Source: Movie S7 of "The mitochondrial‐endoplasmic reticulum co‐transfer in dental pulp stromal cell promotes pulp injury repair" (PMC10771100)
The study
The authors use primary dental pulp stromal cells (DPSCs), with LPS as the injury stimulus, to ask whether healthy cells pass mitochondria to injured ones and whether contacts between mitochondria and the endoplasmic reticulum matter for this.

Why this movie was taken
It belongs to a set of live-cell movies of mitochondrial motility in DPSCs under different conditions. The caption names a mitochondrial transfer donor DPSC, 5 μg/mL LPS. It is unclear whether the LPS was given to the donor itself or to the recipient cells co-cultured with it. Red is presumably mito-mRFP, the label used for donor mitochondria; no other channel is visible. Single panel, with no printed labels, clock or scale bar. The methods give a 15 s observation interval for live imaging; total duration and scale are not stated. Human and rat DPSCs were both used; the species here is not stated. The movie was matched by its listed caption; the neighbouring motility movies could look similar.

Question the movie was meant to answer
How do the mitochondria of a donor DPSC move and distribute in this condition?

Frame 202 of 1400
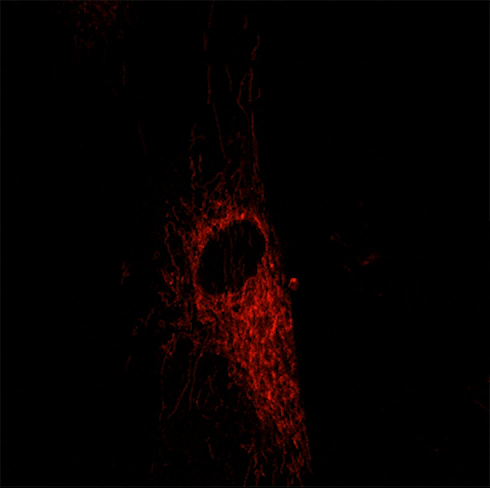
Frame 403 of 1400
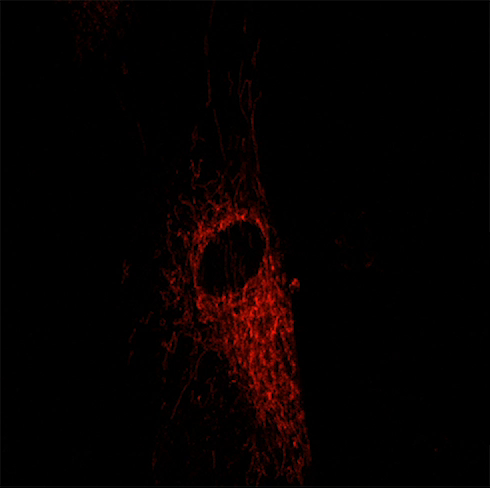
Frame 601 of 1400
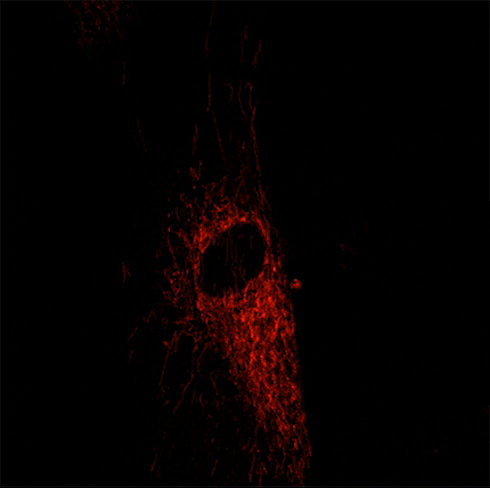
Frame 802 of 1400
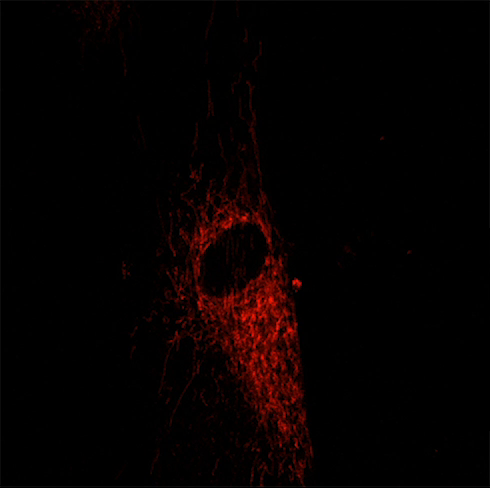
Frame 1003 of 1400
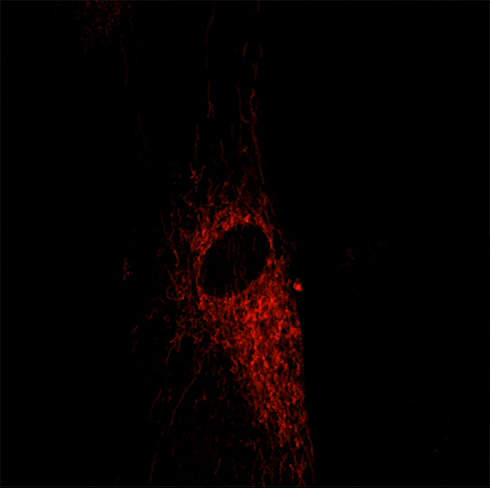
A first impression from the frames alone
A tubule runs outward and probably detaches while its neighbours move inward. Seen: a thin tubule extends by about a fifth of the nuclear length per distinct image. A separate piece then lies ahead of a gap, and a short piece sits still farther out at 802. Its pace is roughly ten times that of the inward shift around it. Established: kinesin can pull thin mitochondrial tubules, and fission can release the tip. Inference: the cell can make a small, mobile mitochondrion by pulling it off an anchored parent, even where the surroundings drift inward. That would be a plausible first step toward export, but no export is seen.

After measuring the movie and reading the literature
A mitochondrial thread grows outward, then separates
Once, in one dental pulp cell, a thin mitochondrial thread lengthened outward from a branch point over three images 15 seconds apart and was in two pieces in the next, while nearby mitochondria drifted slowly inward; this looks like a thread-and-break behaviour already described in other cells.

What cannot be tested comes first. There is one colour, one focal plane and one image every 15 seconds, so neither a sealed break, nor a motor, nor Drp1 or ER involvement can be shown. Everything below rests on one event in one cell.

A looped mitochondrion lies in the cell's upper process. The file repeats 14 real images, 15 seconds apart by the paper's labels. From frame 301 a thin strand grows from a branch point, away from the nucleus. Its tip moves 20, 16 and 16 pixels per image; its foot stays put, so it lengthens from 18 to 34 to 48 pixels. At frame 601 it is a 35-pixel free piece and a 14-pixel stump, with 17 empty pixels between them. Neighbours drift inward by 0.6 to 5 pixels per image. The observation is confirmed up to here. The short piece at the top edge at frames 703 and 802 is real, but its rear end would have had to travel three times faster than before, so its identity is open.

The best reading is a tubule that extended and then divided. Several measurements speak against it. Parent-limb signal fell as the strand emerged. A brightness step lies near the later break. A stationary neighbour shows small gaps that come and go. In the Mfn2-knockdown movie a piece of constant length slides outward, also at 20 pixels per image. A separate mitochondrion sliding out is therefore a serious rival. The fixed foot, growing length and remaining stump still favour tubulation, at about 0.65.

The full sequence appears in none of four other movies. Threads grow in two: with Mfn2 overexpression one joins an outer mitochondrion and a gap opens later; with 10 ug/mL LPS one stays attached. With one cell or field per condition, no effect of LPS or Mfn2 can be claimed. Export was never seen.

The passages found by keyword and all five data figures do not report the event; the supplement text is captions only. The paper proposes detachment from the network but does not show it. The nearest opened paper, PMC10998583, describes exactly this order of events as a natural minority of fissions in five cell lines, and reproduces it by kinesin pulling; KIF5B-driven tubulation is in PMC7478960. What remains new is one example in a dental pulp cell. It scores low.

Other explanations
1. A pre-existing separate mitochondrion slid out along the limb (about 0.23). For: doubled strand at f301, limb signal drop, brightness step at f502, and S5, where a piece about 20 px long emerges from the perinuclear mass and moves outward 252-232-212 px at unchanged length, then stops. Against: here the strand more than doubles in visible length with a fixed foot, and a stump remains.
2. A continuous tubule with its middle out of focus or under the black display cut-off (about 0.10). For: single plane, clipped background, small transient gaps in a neighbour. Against: the gap is 17 px, neighbours stay visible, and the front piece has left that place one image later. No focal stack exists, so it is not excluded.
3. Drift, splice or compression artefact (about 0.02). Drift is small; each image is a block of near-identical frames.
For the far piece only: entry from outside the field (about 0.4); another piece enters at the top edge later.

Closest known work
Nearest: PMC10998583 (opened), tail-autotomy fission: a thin tubule protrudes and disconnects at the junction or within the tubule; 14.3% of natural fissions in COS-7 and 6.8-10.6% in U2OS, 3T3, HeLa, NRK-52E; elicited by kinesin pulling, with DRP1/MFF and ER wrapping. Same: sequence and break within the tubule. Left as new: only one example in a dental pulp donor cell, from a branch point, against inward-drifting neighbours; mechanism untested.
PMC7478960 (opened): KIF5B-driven tubulation at ER contacts; same extension, but about nucleoid transport, not release.
PMC10215794 (opened): review of organelle extensions, including bridging and fusion as in S6.
PMC10472516 (abstract only): mitochondrial transfer in dental pulp; no tubulation in the abstract excerpt.

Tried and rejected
Automatic detection of new elongated segments: version one missed the known event; version two found it but other movies differ in brightness, background and magnification, so its counts are not used; S4 and S5 were then viewed directly. Automatic nucleus measurement failed. Column-based landmark ends were contaminated by neighbours and replaced by component and ridge tracing. In this movie's lower left a second thread lengthens and approaches a lower piece, but its profile is too noisy to establish joining or separation; it is not counted. Conversion to um/s rejected. My first draft had not inspected S4 and S5 and rated the tubulation reading at 0.75.

